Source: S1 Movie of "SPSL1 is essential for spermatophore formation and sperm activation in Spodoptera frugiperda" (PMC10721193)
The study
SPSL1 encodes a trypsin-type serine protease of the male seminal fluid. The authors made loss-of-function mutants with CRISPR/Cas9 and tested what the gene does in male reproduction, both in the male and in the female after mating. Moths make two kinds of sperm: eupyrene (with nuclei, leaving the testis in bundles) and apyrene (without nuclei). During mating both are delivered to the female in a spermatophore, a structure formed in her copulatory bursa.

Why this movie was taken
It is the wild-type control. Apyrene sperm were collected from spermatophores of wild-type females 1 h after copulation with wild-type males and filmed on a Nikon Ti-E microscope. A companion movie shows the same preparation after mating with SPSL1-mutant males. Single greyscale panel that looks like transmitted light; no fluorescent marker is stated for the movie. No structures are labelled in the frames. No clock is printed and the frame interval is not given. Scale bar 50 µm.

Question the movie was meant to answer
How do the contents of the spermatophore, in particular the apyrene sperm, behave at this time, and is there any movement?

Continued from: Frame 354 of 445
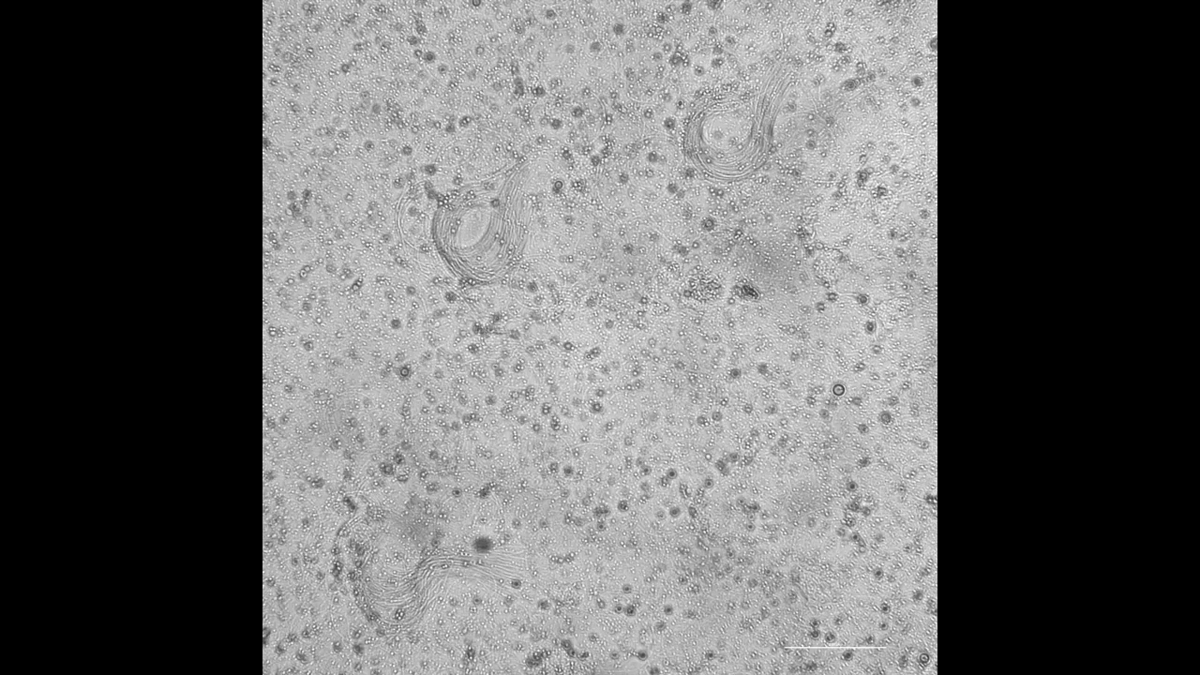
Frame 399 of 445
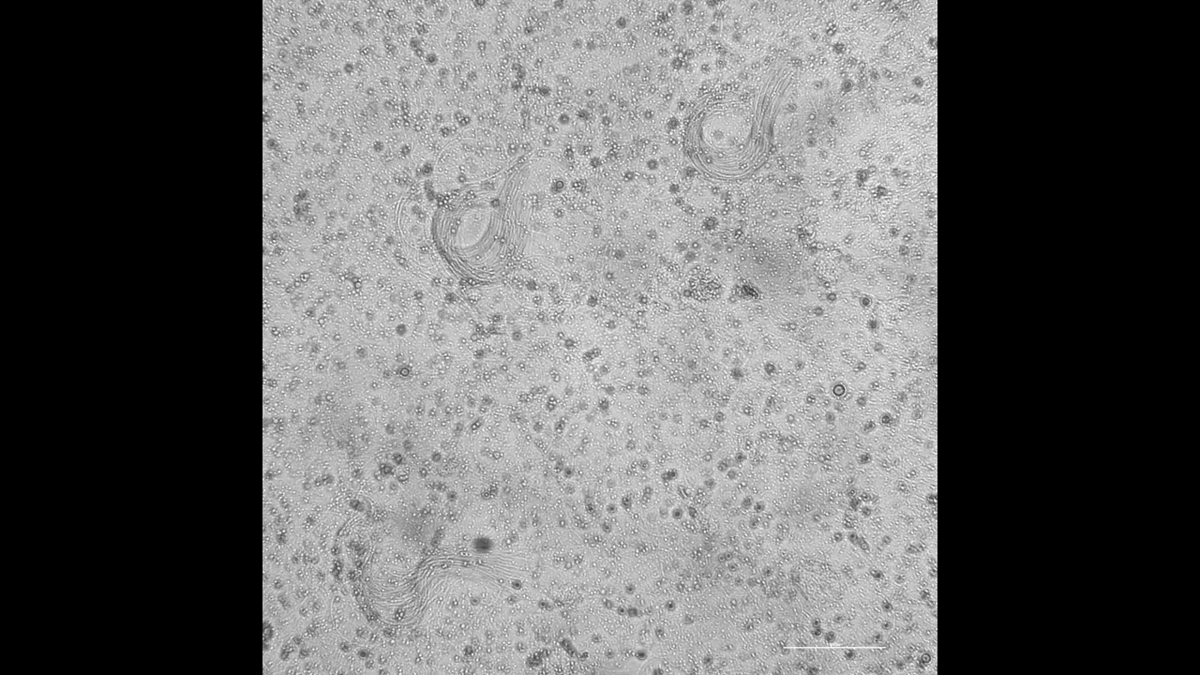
The spermatophore fluid keeps its weak shared current, and the granules that stop and start within it are again not the same ones. About 82% of the mobile secretory granules keep the common heading; 13 of some 234 move more than 2 µm against it, slightly more than before. The ring-shaped granule below the left-hand loop has halted, shifting less than 1 µm. A dark granule about 25 µm from it moves some 4 µm and turns on the way: it first creeps across the current, then joins it into the central suspension. About 95 µm away, another dark granule barely moves at first and covers most of its 3–4 µm later. The pair that parted earlier separates further, from about 14 to 16 µm.

Turns and unequal timing show that each granule meets its own obstacles or pushes, while the bulk flow stays constant in direction. Snagging, depth differences and apyrene flagella all remain possible causes. Faint arcs, probably free apyrene flagella, come and go, but none can be followed through a beat, so motility is still inferred.

All three bundles keep their curves, with no visible release of sperm.

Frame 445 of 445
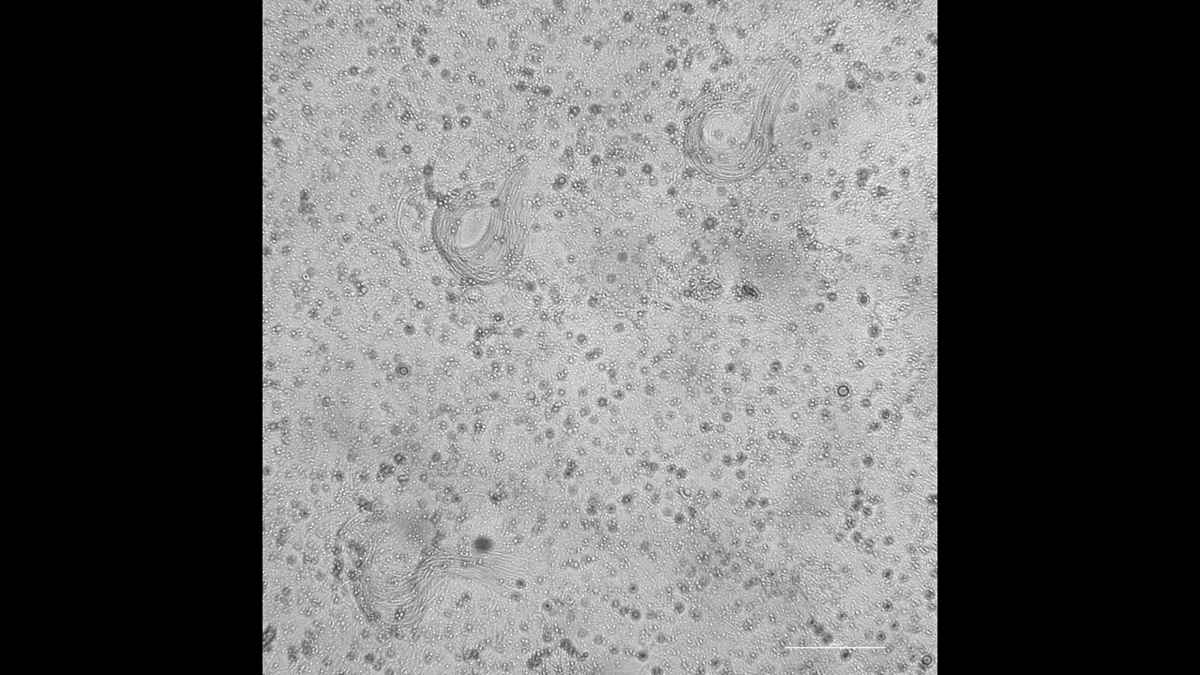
The spermatophore contents are still creeping in the same direction as the movie ends, about 87% of the mobile granules sharing it, with no sign of slowing overall. The granule pair that parted earlier separates further, from about 16 to 22 µm, and now both members move: one goes some 3 µm with the stream while its partner drifts about 4 µm against it. A dark granule below the left-hand loop advances about 4 µm, yet the ring-shaped one near it stays put. Another ringed granule, far across the field, begins to creep and covers about 2 µm with the stream, as if it had come loose from the glass.

The bulk motion fits a weak, lasting current. Individual exceptions such as the diverging pair need something more, which could be pushes from activated apyrene sperm, snagging, or flow that differs with depth. Because no flagellum can be followed through a beat, these frames establish movement of the contents, not apyrene motility.

The three bundles never visibly deform or release sperm.

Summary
After mating, the spermatophore holds both sperm types in male seminal secretion. In the silkworm, a male trypsin-like protease both activates apyrene sperm and frees eupyrene sperm from their bundles; apyrene stirring may help the second step [PMC10926456]. Here, 1 h after mating, secretory granules and faint filaments, probably apyrene sperm, surround three looped or S-shaped filament bundles, probably eupyrene. No clock or frame interval is given, so timing is by frame.

The contents creep in one shared direction from start to end, the way the S-shaped bundle's fan points. In every interval 82–88% of the mobile granules go that way, typically 1.4–2.2 µm per interval, at a nearly constant pace. Each granule also wanders: one ring-shaped granule barely moves up to frame 125, advances about 11 µm by frame 239, and ends about 18 µm from its start. Another ringed granule moves only about 3 µm in all, mostly after frame 399. A neighbouring pair parts from about 9 to 22 µm between frames 275 and 445. The bundles keep their curves and positions.

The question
Partly answered. The contents move almost everywhere except at the bundles, clumps and a few stuck granules. The main motion is a field-wide current, which sperm need not drive. On top of it, granules move individually, with almost no agreement between neighbours more than about 10–15 µm apart, and this could be apyrene nudging, Brownian jostling or snagging. Faint curved filaments appear between the granules, and some stay fixed, but none could be followed through a beat. The file holds only about 160 different images, each repeated a few times, so fast beating could be missed. Apyrene motility is therefore not demonstrated.

In the SPSL1-mutant companion, most granules stay still and flow is confined to channels between packed, static areas. That fits more fluid contents in the wild type, but with one field each and currents in both, it does not show that SPSL1 activates sperm.

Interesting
1. The wild-type bundles show separate filaments that fan apart, while the companion's thick coiled strands have smooth, sharp outlines. The wild-type bundles may have lost a sheath that the mutant keeps, without yet releasing sperm. The difference is clear in these two fields; its cause is a guess. A DNA stain, later time points and counts over many females would test it.

2. Faint arcs outside the left-hand loop persist from frame 1 to 445 while granules flow past. They could be sperm partly loosened from that bundle, or free apyrene sperm caught on it or on the glass. I am unsure, as they are barely resolved. Nuclear and tubulin staining with high-magnification imaging would tell.

3. Granules stop, start and part from their neighbours inside a steady current. Their sideways wandering grows somewhat faster than plain diffusion would give, which hints at pushes but could also come from flow that differs with depth. The motion is well supported, the mechanism is not. Tracking added beads in a sealed chamber, with flagella immobilised or proteases inhibited, would separate beating, flow and snagging.

